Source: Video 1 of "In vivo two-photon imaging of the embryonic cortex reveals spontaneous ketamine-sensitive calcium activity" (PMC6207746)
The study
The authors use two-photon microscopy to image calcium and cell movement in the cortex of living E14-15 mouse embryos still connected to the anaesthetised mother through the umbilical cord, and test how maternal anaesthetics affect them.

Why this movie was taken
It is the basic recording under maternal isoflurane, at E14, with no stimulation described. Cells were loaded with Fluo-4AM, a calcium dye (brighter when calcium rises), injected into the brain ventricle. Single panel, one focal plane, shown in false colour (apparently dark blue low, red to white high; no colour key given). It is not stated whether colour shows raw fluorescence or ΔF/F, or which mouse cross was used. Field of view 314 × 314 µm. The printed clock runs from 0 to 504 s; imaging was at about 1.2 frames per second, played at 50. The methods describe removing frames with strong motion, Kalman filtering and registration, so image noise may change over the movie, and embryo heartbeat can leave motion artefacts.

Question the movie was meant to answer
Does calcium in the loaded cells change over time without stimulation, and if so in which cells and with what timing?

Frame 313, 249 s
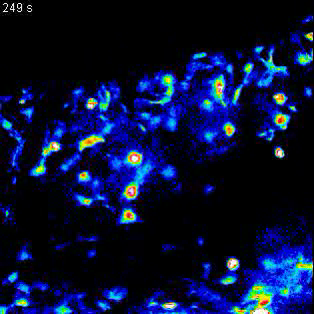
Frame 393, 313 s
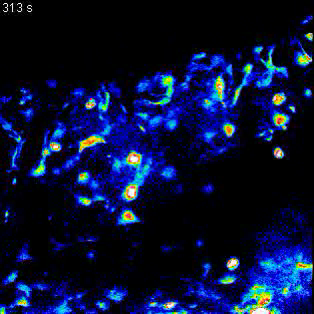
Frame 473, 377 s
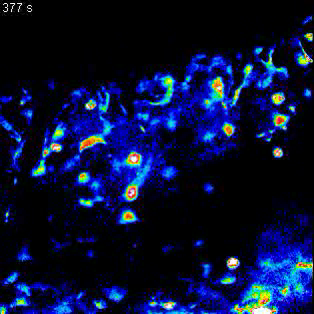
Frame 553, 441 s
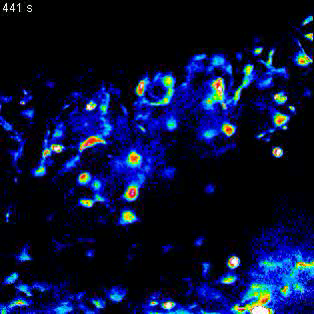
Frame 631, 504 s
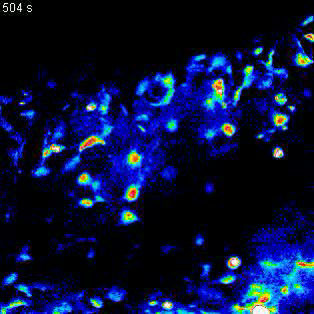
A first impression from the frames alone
The largest calcium transient occurs in a cell that forms part of a ring around a vessel-sized hollow. Seen: the soma is dim at 377-388 s, slightly brighter at 403 s, near the top of the scale at 441-446 s, lower at 460 s and dim again by 475 s. The bent-process cell facing it across the hollow hardly changes, and most neighbours stay steady. The soma lies flattened along the ring. Known: pericytes, endothelial cells and young neurons can all show slow calcium transients. Inference: the rise and return look like real calcium in one cell. Its place on a ring leaves open that it is a mural or endothelial cell, so part of the 'neuronal' activity could be vascular. The outline sharpens and then softens with the signal, so a depth shift may contribute.

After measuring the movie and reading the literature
Slow calcium rise beside a round hollow
One cell beside a small round hollow at the edge of a living mouse embryo's cortex shows a real, slow calcium rise of about 45 seconds, but the paper already plots this exact cell as an example ('Cell 4' in its Figure 2), and nothing shows that it belongs to a blood vessel.

The tests that would name this cell's type (vessel dye, inert dye, z-stack, staining) cannot be run on this movie, so the vascular reading stays untested. What can be checked is the event, and that is real: one main rise, in one cell.

The soma beside the small hollow stays roughly level from about 200 s, shows a small bump near 400 s, peaks at 442-446 s and is largely back by 475-490 s, with a half-width of 45-46 s. The rise fills the soma and two thin tails on that side of the ring. The bent-process cell opposite rises by two to four of its own baseline SDs, but only about 5-8% of the soma's change; three of three neighbours change less than that or about as little. Drift is about 0.4 µm or less and the footprint area at the peak is unchanged. Against a purely optical constancy, the bright centre shifts by about 2 µm and the outline stays longer afterwards, so some movement of the cell is possible. It is the largest clear rise-and-return in this crop; one start-up step ranks just above it.

The event is already in the paper. Figure 2b circles this soma beside the same crescent as Cell 4. Its trace has the same bumps and late peak at about 50% ΔF/F, although its time bar is about 8% off from the movie clock. Figure 2d marks it active and the crescent inactive. Widths of 40-50 s lie in the tail of the authors' histogram. Slow local rises also appear in Video 2 (22 of 133 spots) and Video 4 (82 of 229 spots), of which 4 and 18 are 35-60 s wide. The ketamine movie gave no usable control.

The first reader's addition is the vascular reading. The shape allows it, but nothing shows that the hollow is a vessel: its width has no trend and it flickers like equally dim pixels, a weak test. Adult mural cells fire 3 s events many times a minute, whereas Cajal-Retzius cells at E15 show isolated events of about 36 s, and the dye mainly loads Reelin-positive marginal-zone cells. I infer a marginal-zone neuron (0.65) over a vessel-wall cell (0.25). The authors already suggest pericytes near vessels; only applying that to Cell 4 would be new. As a finding it is ordinary and already plotted.

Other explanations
1) Vessel-wall cell (pericyte, smooth muscle, endothelium), about 0.25. For: soma and tails follow a hollow 13-15 µm across; the authors propose pericytes as triggers near vessels. Against: no change of hollow width with the event; flicker in the hollow (median SD 0.497) equals that of equally dim pixels (0.500), a weak test with no positive control, slow frames and Kalman filtering; adult mural cells in anaesthetised mice fire events of about 3 s, 7-8 per minute for smooth muscle and ensheathing pericytes, though adult values need not hold at E14.
2) Depth shift or movement of this cell as the main cause, about 0.06. For: centroid shift of 1.5-2.5 px, longer outline that does not fully revert, and a small rise in the crescent. Against: drift about 0.4 px or less, unchanged footprint area at peak, smooth rise and return.
3) Macrophage or microglia, about 0.06. For: brain-border macrophages exist (search results only). Against: nothing in the movie points to one.
4) Display or filter artefact, under 0.02: the authors' ΔF/F trace shows the same event, though from the same recording and possibly the same filtering.

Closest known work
Nearest: PMC6207746 (source, opened): same cell, same event plotted; all that is left is the unmentioned hollow beside it. PMC10455361 (opened, passages): E15 hemisphere explants, Cajal-Retzius spikes under 1 min, mean 0.60 min, no obvious correlation, meninges silent; same kind and timing, but ex vivo with GCaMP6s. PMC4701926 (opened, passages): same lab's earlier in vivo embryo method; evoked waves, blood flow seen as erythrocyte shadows in autofluorescence. PMC8294852 (opened, passages): adult mural-cell calcium, events about 3 s and many per minute; differs. PMC13556013 (abstract start only): Cajal-Retzius network integration.

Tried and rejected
First detector on Videos 2-4, unregistered: hits were image borders, start-up ramps and synchronous motion; discarded, replaced for Videos 2 and 4. Movie-wide ranking in Video 1 picks up many start-up ramps at 100-130 s. Video 7 as a crop of Video 1: correlation 0.22, rejected. Area above half maximum fell from about 126-153 to 84-94 px at the peak, which could mean refocusing; that window takes in the neighbouring ring, and the connected-component measure gives 92 against 90 px. Flicker test for blood flow: null, no positive control.

